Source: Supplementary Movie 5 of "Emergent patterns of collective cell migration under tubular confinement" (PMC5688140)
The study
The authors let sheets of epithelial cells migrate into fibronectin-coated circular channels (microtubes) in PDMS, 25 to 250 µm in diameter, and ask how the tube diameter affects the organisation and collective movement of the cells.

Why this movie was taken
It is one of three velocity-field movies, for tubes of 25, 100 and 250 µm; this one is the 100 µm tube. The cells are untreated MDCK (dog kidney epithelial) cells stably expressing histone H1-GFP, so the white/grey objects are nuclei; cell bodies are not labelled. Confocal z-stacks of the whole tube were computationally cut open and flattened: the horizontal axis is the tube circumference, so the left and right edges meet in the real tube, and the vertical axis is the tube length. Overlaid arrows are local velocities from particle image velocimetry (PIV): arrow direction is direction of motion, and colour is speed (blue 0 to dark red 0.8 µm/min). One frame every 10 min; printed clock (h:min) from 00:00 to 22:20. Scale bar 60 µm.

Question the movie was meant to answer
How are the direction and speed of cell movement distributed across the cell sheet in a 100 µm tube, and how do they change over time?

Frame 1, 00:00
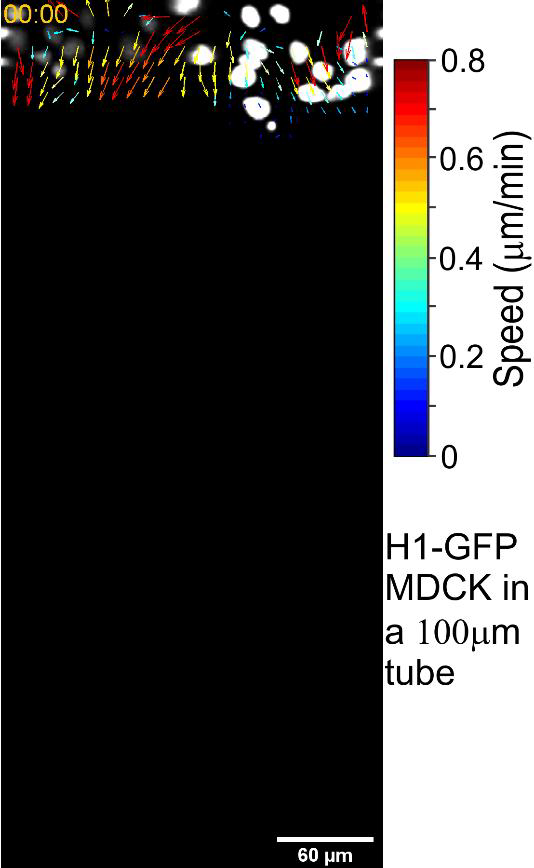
MDCK cells are kidney epithelial cells that stay joined by E-cadherin junctions and crawl by pushing lamellipodia over a matrix, here the fibronectin lining the tube. Free space ahead normally releases such a sheet: edge cells polarise toward the gap, and pulling through their junctions helps orient the cells behind. In a tube the sheet also closes on itself around the circumference, so cells can move sideways without meeting a lateral border. The experiment asks how this curved, closed geometry shapes the direction and speed of the flow. H1-GFP reports only nuclei, so protrusions and junctions are invisible.

The sheet has just entered the tube: its nuclei lie within roughly the first 80 µm, and the wall ahead is empty. Advance is not yet uniform around the circumference. One sector moves down the tube, partly obliquely, at about 0.5–0.8 µm/min, while around the bright, clustered nuclei velocities are mixed and mostly slower. The foremost large nucleus sits where motion is nearly zero, so the most advanced cell is not the fastest now. The small body ahead of it may be a nuclear fragment from a dying cell. The fast sector's nuclei are dim, making its velocities less certain.

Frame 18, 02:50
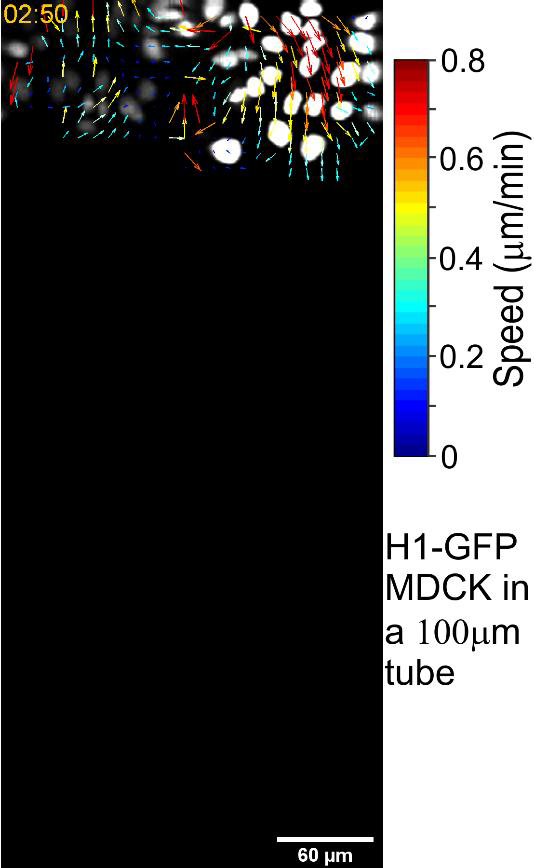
The sheet is advancing in uncoordinated bursts, with little sign yet of a steady flow. On the bright-nuclei side, the foremost nuclei moved only about 25 µm further in, a net rate near 0.15 µm/min, although local speeds often reached 0.5–0.8. The early fast sector did not keep its course: its flow fell close to zero within about 80 minutes, turned partly sideways around the circumference, and now runs mostly back toward the entrance, despite a net advance of its nuclei.

Cells already divide as they enter. In the dim sector a bright nucleus condenses to a bar at 01:50 and is two parallel plates, about 9 µm apart around the tube, by 02:00; the small daughters stay side by side.

Fast forward motion now lies among the brighter cells. It is strongest in the rows behind the edge, slower at the front, and almost absent at one large leading nucleus. More nuclei fill this sector, so cells are entering from behind. Followers thus outpace leaders for now, perhaps closing up behind them or pushing; nuclei alone cannot separate pushing from active crawling. Directional cues from the free edge are probably not yet shared around the whole ring. The small body beside the leading nuclei stays visible until about 01:50 and is then lost, so its fate is unclear.

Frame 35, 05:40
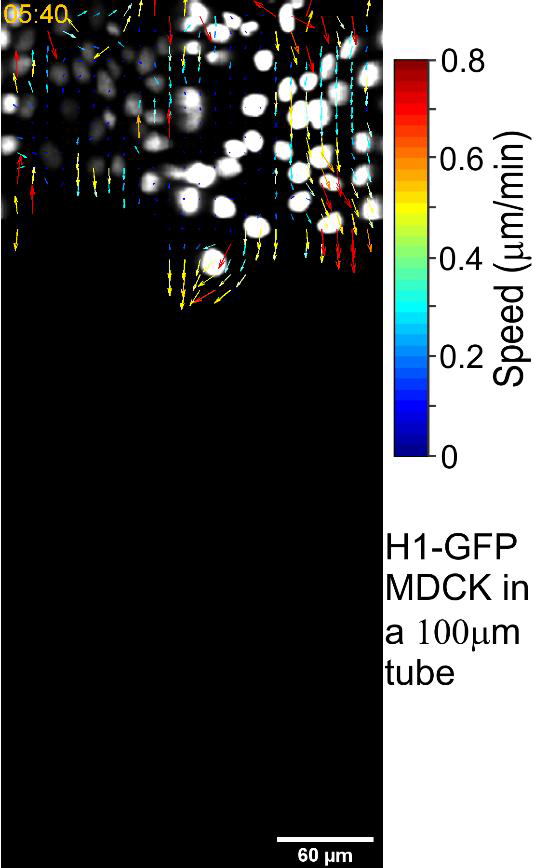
The sheet has moved from scattered bursts to a more sustained advance. Its front goes about 70 µm further in, roughly 0.4 µm/min against 0.15 before, but mostly on one side. A cell from the row behind speeds past the stalled large nucleus and takes the lead, so leadership is a role cells exchange. The former leader creeps on at about 0.2 µm/min.

Around 04:40–05:10 most cells of the brighter sector move down the tube together at about 0.3–0.5 µm/min. By 05:40 that order has broken up: some rows behind the front nearly stop, one flank runs fast, and the dim sector, whose edge gained only about 30 µm, still has patches moving backward. The new leader turns obliquely around the wall toward this lagging sector's empty space.

Nuclei near the front have spread apart, so cells there are probably flattening and stretching. This fits pulling from the edge better than pushing from behind, though without forces or protrusions it remains inference.

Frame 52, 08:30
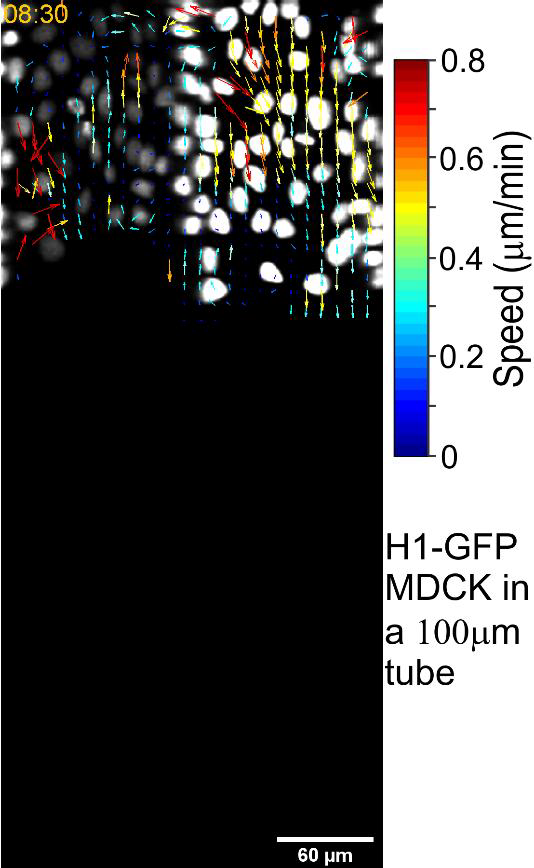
The sheet loses its leader to cell division and fills in around it rather than extending the finger. The foremost nucleus stretches at 05:50, jumps back about 16 µm by 06:00, condenses, and by 06:20 has become two small bodies that then separate along the tube. The oblique turn ended for that reason: the cell probably loosened its grip on the fibronectin as it rounded for mitosis, a stage at which adherent cells are known to dismantle integrin adhesions [PMC9106588]. One daughter then lies beside the neighbour that followed, and this close pair holds the tip for over an hour; the two are therefore probably not sisters. The foremost position gains only about 15–20 µm in almost three hours, about 0.1 µm/min, while the neighbouring bright-sector edge gains roughly 35 µm and the dim edge about 30 µm.

A dim-sector edge cell also divides, its plates about 11 µm apart at 06:40, and a nucleus nearby fragments from 06:50 on, so that cell is probably dying.

From about 07:30 the bright sector's followers stream down the tube at 0.3–0.5 µm/min, while the tip almost stops by 08:30. This weakens the case for pulling by the leader alone; followers are probably crawling too, or pushing. Across the unwrapped seam, cells flow obliquely from the advanced sector into the lagging one, a sideways route the closed tube allows. The dim sector's interior still partly reverses, so coordination remains regional.

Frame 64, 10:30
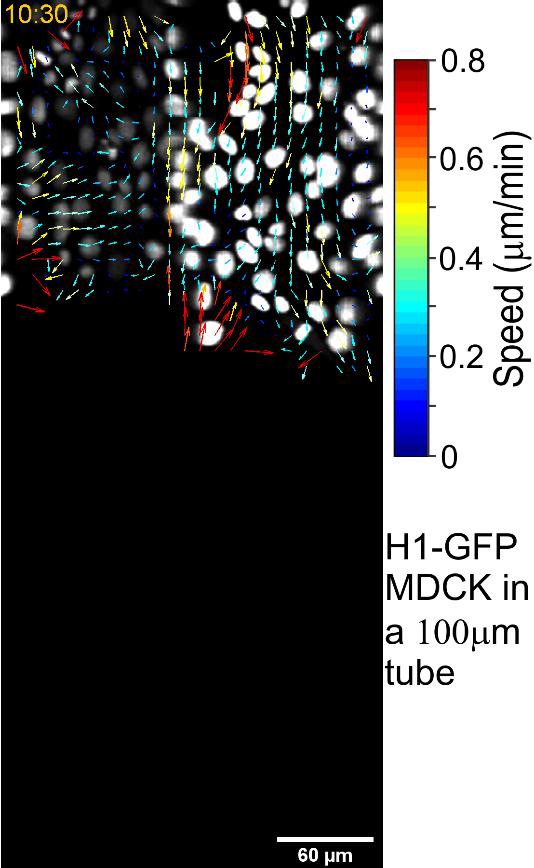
The sheet is advancing again through a short-lived leader, while sideways flow supplies its lagging side. One edge cell of the bright sector breaks ahead, its nucleus moving about 25 µm between 09:10 and 09:50, near 0.6 µm/min, then stalls. Between 10:10 and 10:20 it jumps back about 12 µm, and by 10:30 it has shrunk to a small compact body, so it is probably in mitosis. Just behind, another edge cell divides: its nucleus is a bar at 09:50 and two plates about 13 µm apart at 10:00. A neighbour that gained about 14 µm now shares the front with a nucleus of the earlier pair. Net advance is about 30 µm, or 0.25 µm/min. Leadership thus still passes between cells, here probably because a leader that rounds up to divide loosens its hold on the fibronectin.

Behind them, much of the bright sector flows steadily down the tube at about 0.3 µm/min. In the dim sector, backward motion has largely given way to circumferential flow near 0.3 µm/min, so cells there move together but around the tube; its edge still trails by roughly 50 µm. Vectors at one front nucleus now point backward at about 0.7 µm/min, although it had just advanced, so a second recoil is probably beginning.

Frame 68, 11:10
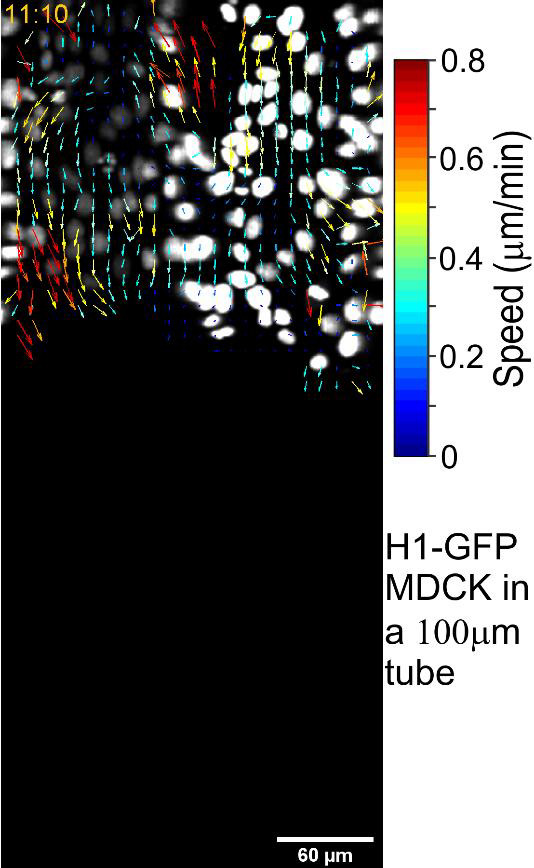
The sheet is dividing as it migrates, and division interrupts its front. The edge nucleus whose vectors pointed backward at 10:30 retreats about 9 µm by 10:40, condenses, then splits into two parallel plates by 11:00. The recoil probably came from the cell loosening its grip on the fibronectin as it rounded for mitosis, as dividing epithelial cells often do. The short-lived leader that had recoiled by 10:20 follows the same course: its compact body gives way to two small nuclei about 15 µm apart at 10:40, and one of these daughters is now the foremost nucleus, creeping on at about 0.2 µm/min. A further cell, several rows back, shows paired plates at 11:10, so proliferation is not confined to the edge.

The rows around the first of these divisions surged at 0.5–0.8 µm/min around 10:50, partly reflecting chromosome separation, then nearly stopped. Meanwhile the dim sector's circumferential flow broke up and became a shared down-tube flow at about 0.3–0.7 µm/min, so the lagging side is now pushing forward. A fast backward patch remains near the entrance, so coordination is still regional.

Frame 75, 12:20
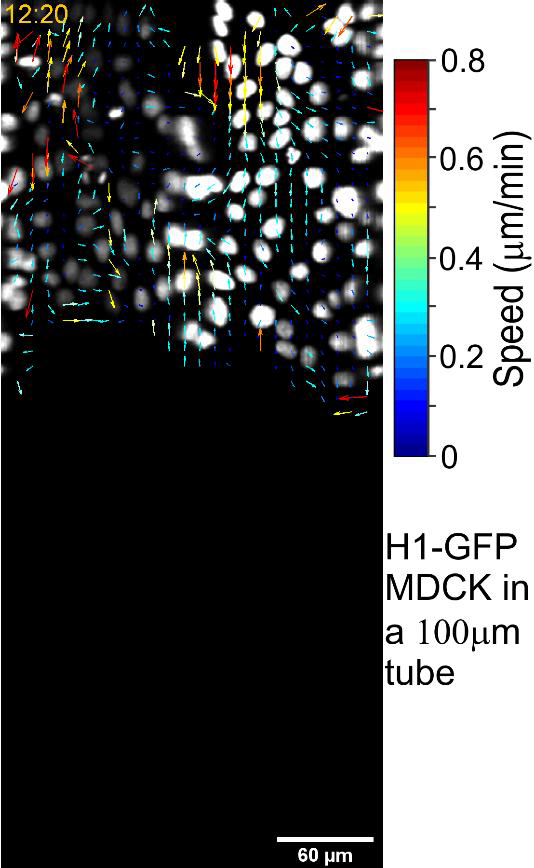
The sheet gains little ground because its surges are not shared between regions. The leader moved about 10 µm down the tube and 15 µm around the wall, mainly around 11:20–12:00, then almost stopped. Its sideways turn may have followed free wall toward the lagging side.

On the other flank of the bright sector, cells a few rows behind the edge crept forward until about 12:00, then reversed. Their nuclei retreated about 13–17 µm in 20 minutes, matching backward vectors of 0.5–0.7 µm/min, while the foremost nuclei there barely moved. The reversal is therefore not the whole edge retracting. Rear neighbours may be pulling these cells back through their junctions, or they may have repolarised; nuclei cannot tell which.

The dim sector's forward push was real but brief: its edge beside the bright cells gained about 20–25 µm by 11:50 and the rest about 10 µm, then it stalled and now flows partly around the tube. Near the entrance, part of it runs backward, while bright-sector cells alongside stream inward at 0.5–0.7 µm/min, replenishing the sheet. Division adds cells as well: an edge-side bright cell shows plates about 11 µm apart at 11:20, and a dim cell splits between 11:30 and 11:40.

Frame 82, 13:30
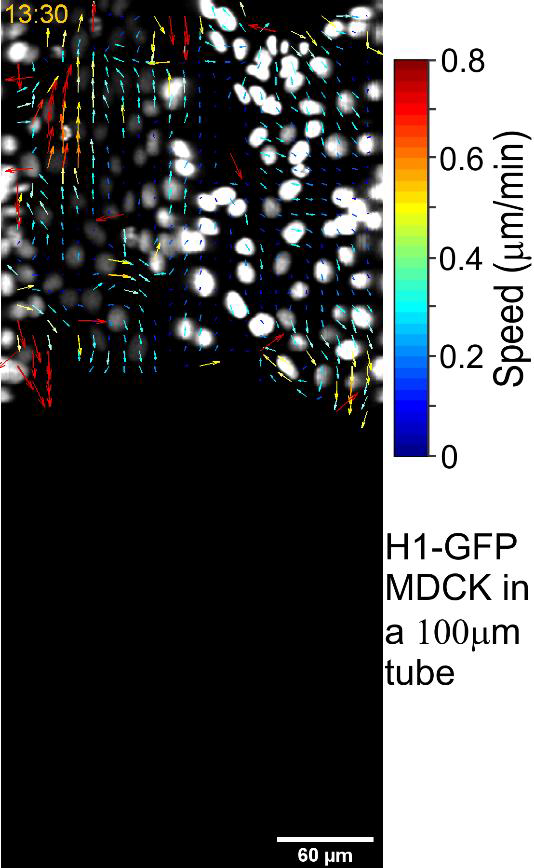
The sheet is evening out its front, but its lagging sector is pulling in two directions. The dim sector's edge surged at about 0.5–0.7 µm/min around 12:40–13:10 and gained roughly 15–30 µm (faint nuclei make this approximate), drawing nearly level with the bright flank, whose front pair stayed put. Behind that edge, cells turned back, and by 13:30 a broad band flows toward the entrance, up to 0.8 µm/min. Such diverging flow should stretch the cells between, probably because edge cells polarise toward free wall while those deeper lack that cue.

At the bright–dim border, one nucleus condensed into a bar at 12:30, became two parallel plates by 12:40, then separated along the tube, so some fast vectors there reflect chromosome movement.

The bright sector's rear cells swung from down-tube to circumferential flow at 0.2–0.3 µm/min by 13:00–13:20. The tip gained only about 10 µm, but by 13:30 cells on both sides of the seam advance together at 0.5–0.8.

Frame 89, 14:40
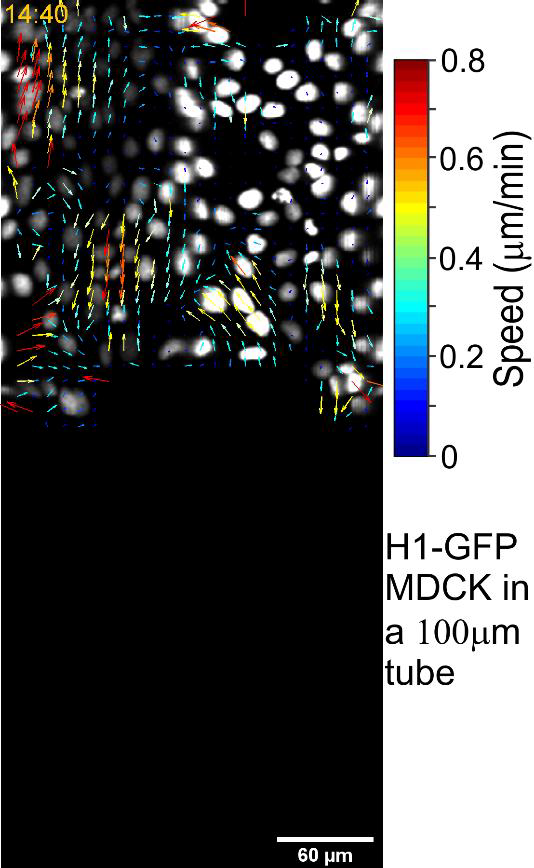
The sheet is spreading sideways around the wall rather than pushing deeper. A tip nucleus crosses the seam and slides about 40 µm around the wall, at roughly 0.5 µm/min, to lie ahead of the dim sector's edge, then almost stops by 14:40. The front gains only some 5–10 µm. From the opposite flank of the gap, a bright edge nucleus also moves about 20 µm toward the dim sector while slipping slightly back. Free wall beside these cells probably steers them as strongly as the wall ahead.

Behind them, flow still diverges. Near the entrance, dim cells run backward at 0.5–0.8 µm/min throughout, whereas nearer the edge a patch switches from mixed motion at 14:20 to down-tube flow at 0.5–0.7 by 14:30–14:40. A bright interior patch instead jumps backward at 14:30, then turns obliquely, so coordination remains local and brief.

Division continues inside the bright sector: two short plates separate along the tube from about 9 to 17 µm between 14:20 and 14:30. A lobed nucleus nearby may be dying or in abnormal mitosis.

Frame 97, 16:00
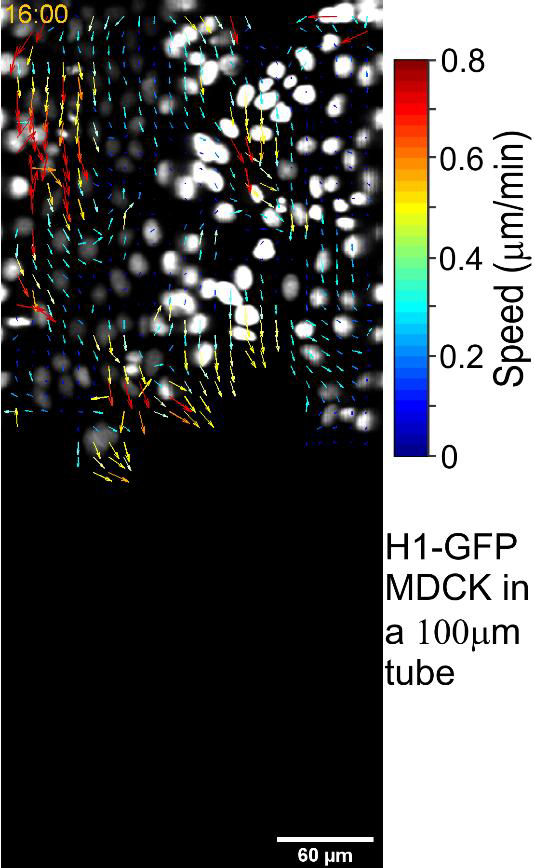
The sheet resumes its advance, led by the cell that crossed the seam. Its nucleus barely moves down the tube until 15:20, then travels about 22 µm deeper by 16:00, near 0.55 µm/min, while angling around the wall into the recess between the two advanced sectors. A border cell at the recess edge keeps pace, going about 25 µm deeper after 15:20. Across the recess, the bright edge nucleus that had slid sideways instead slips back about 10 µm by 15:20 and stays there, and the trailing flank beyond gains only about 10 µm. The advance is therefore one-sided.

Behind the leader, cells along the bright–dim border form a down-tube stream at about 0.4–0.5 µm/min around 15:10–15:20, reaching from near the entrance almost to the edge. This stream precedes the leader's surge, so followers probably contribute traction or relieve tension holding it back. Near the entrance, dim cells abandon their backward flow and run inward at 0.5–0.8 by 16:00, perhaps by repolarising; the stream itself has by then broken up.

A bright-sector cell divides at 15:10, its chromosome plates about 12 µm apart. The lobed nucleus stays fragmented through 15:50 without forming two plates, which favours cell death over mitosis.

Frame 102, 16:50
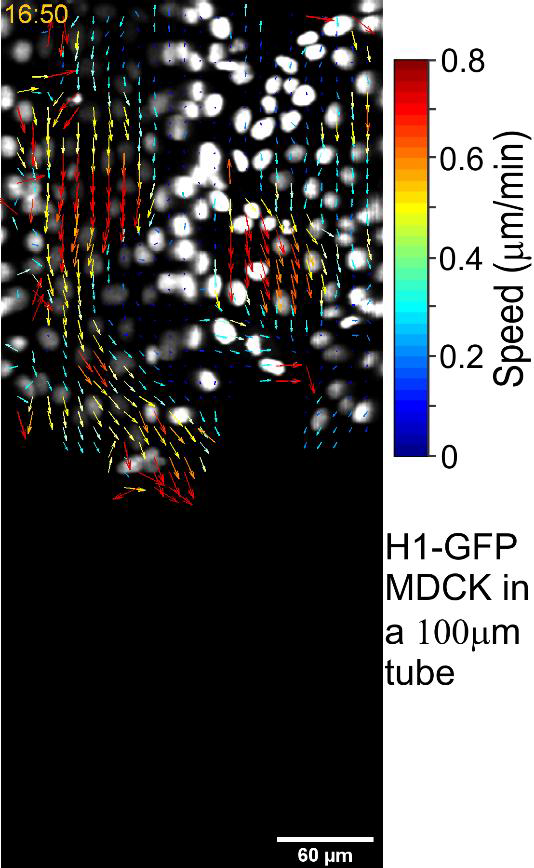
The sheet is closing the recess in its front, fed by its most sustained stream so far. In the dim sector, inward flow at 0.4–0.8 µm/min persists for the whole 50 minutes, and by 16:50 it has widened into a band that bends obliquely toward the leader. Its followers have probably aligned their polarity through junctional pulling or crowding; nuclei cannot separate these.

The leader goes about 14 µm deeper and 25 µm around the wall, slipping back briefly near 16:30 as its nucleus compacts into a bar. It looks two-lobed by 16:50, so it may be dividing, but an overlapping neighbour is possible. From the opposite flank, an edge nucleus moves steadily about 20 µm inward and 20 µm around the wall, toward the trailing flank beyond.

Order is still incomplete: border cells move backward around 16:10–16:40, one nucleus by about 14 µm in 20 minutes, then nearly stop. On the trailing flank a cell divides, its plates separating from roughly 8 to 14 µm between 16:30 and 16:40.

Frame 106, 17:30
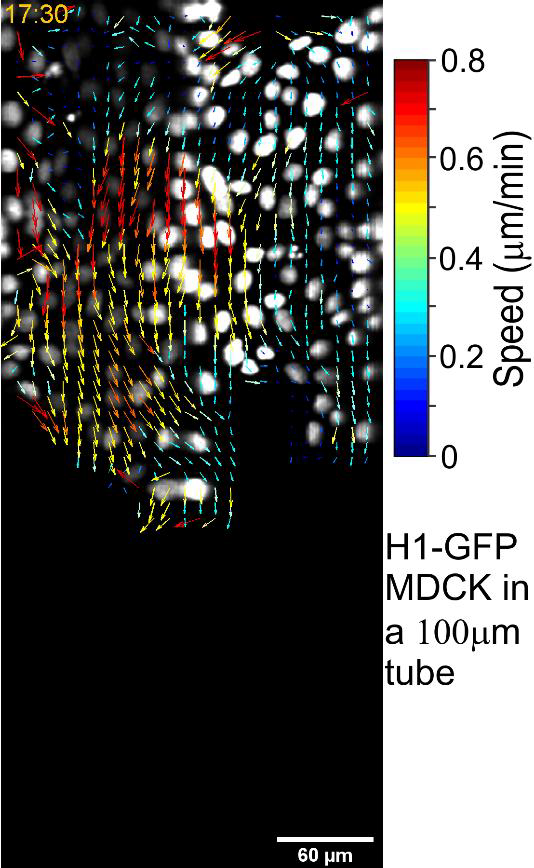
The sheet is joining its separate streams into the broadest coordinated advance so far. At 16:50 fast cells in the dim and bright sectors flank a nearly motionless border. Border cells begin following at 17:20, and by 17:30 some run down the tube at 0.6–0.8 µm/min. For the first time a band of cells moves down the tube all the way round the ring, though unequally: much of the bright sector goes at only 0.2–0.3 µm/min. Moving neighbours on both sides have probably dragged or aligned the border cells through junctions. Cells nearest the entrance remain slow and mixed, so order is strongest toward the front.

The leading nuclei travel about 17 µm deeper and 24 µm around the wall, and a neighbour behind them goes about 16 µm deeper. The two-lobed leader now looks like two touching nuclei of unequal brightness; no separating plates appeared, favouring overlap over division. The trailing flank's edge gains about 13 µm.

At the recess border, a compact bar-shaped nucleus at 17:00 is replaced by two small ones about 14 µm apart at 17:10, so a cell divides without halting the surrounding flow. A fragmented interior nucleus persists throughout, consistent with cell death.

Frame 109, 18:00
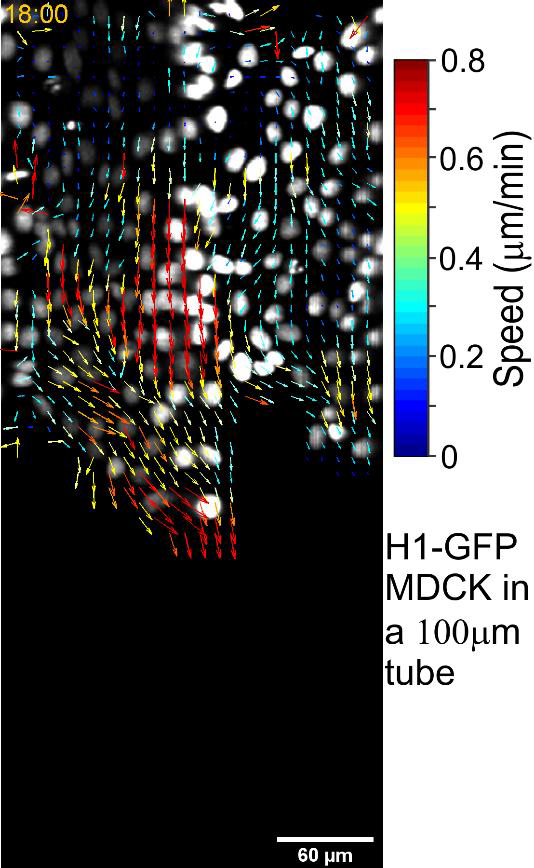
The sheet's fast stream has moved toward the front and the bright–dim border, where followers now catch up with the edge. The border cells that began moving last are now fastest: several nuclei travel about 30 µm down the tube in 30 minutes, while neighbours deeper in the bright sector cover about 12 µm, so cells probably shear past one another there. The nuclei at the recess edge gain only about 10 µm, so the cells between are being crowded. Followers must be crawling or pushed from behind, since the edge is too slow to tow them. Dim cells nearer the entrance, fast at 17:30, have largely slowed, so fast motion passes through the sheet as a pulse.

The leader goes about 10 µm deeper, then turns about 7 µm around the wall, and by 18:00 vectors beside it reach 0.7–0.8 µm/min. Its fainter companion drifts the other way, their spacing growing from about 19 to 32 µm, which supports two overlapping cells. The trailing flank gains no more than about 10 µm.

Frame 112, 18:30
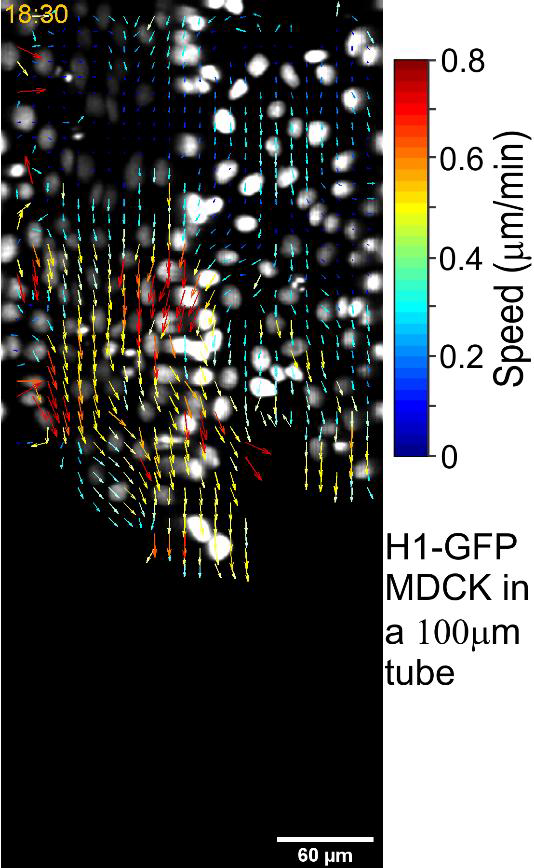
The sheet now advances at its tip again, while the border stream behind it keeps running and begins to slow at its front. The leader goes about 25 µm deeper, and its fainter companion turns back and follows, closing their spacing from about 32 to 18 µm. The companion brightens as it comes around the wall, so sector brightness probably reflects imaging depth more than H1-GFP level.

Border cells cover another 23–25 µm, while bright-sector cells beside them move about 2–10 µm, so shear persists. The recess-edge nuclei ahead of the stream gain only about 8–17 µm, so crowding continues, and by 18:30 the stream's forward rows have slowed. The dim sector's oblique flow has partly turned down the tube, near 0.5 µm/min. Cells near the entrance are almost still, so the sheet should be stretching behind the stream.

A dim cell divides inside the flow, its plates separating from roughly 5 to 11 µm, and keeps its place in the moving sheet.

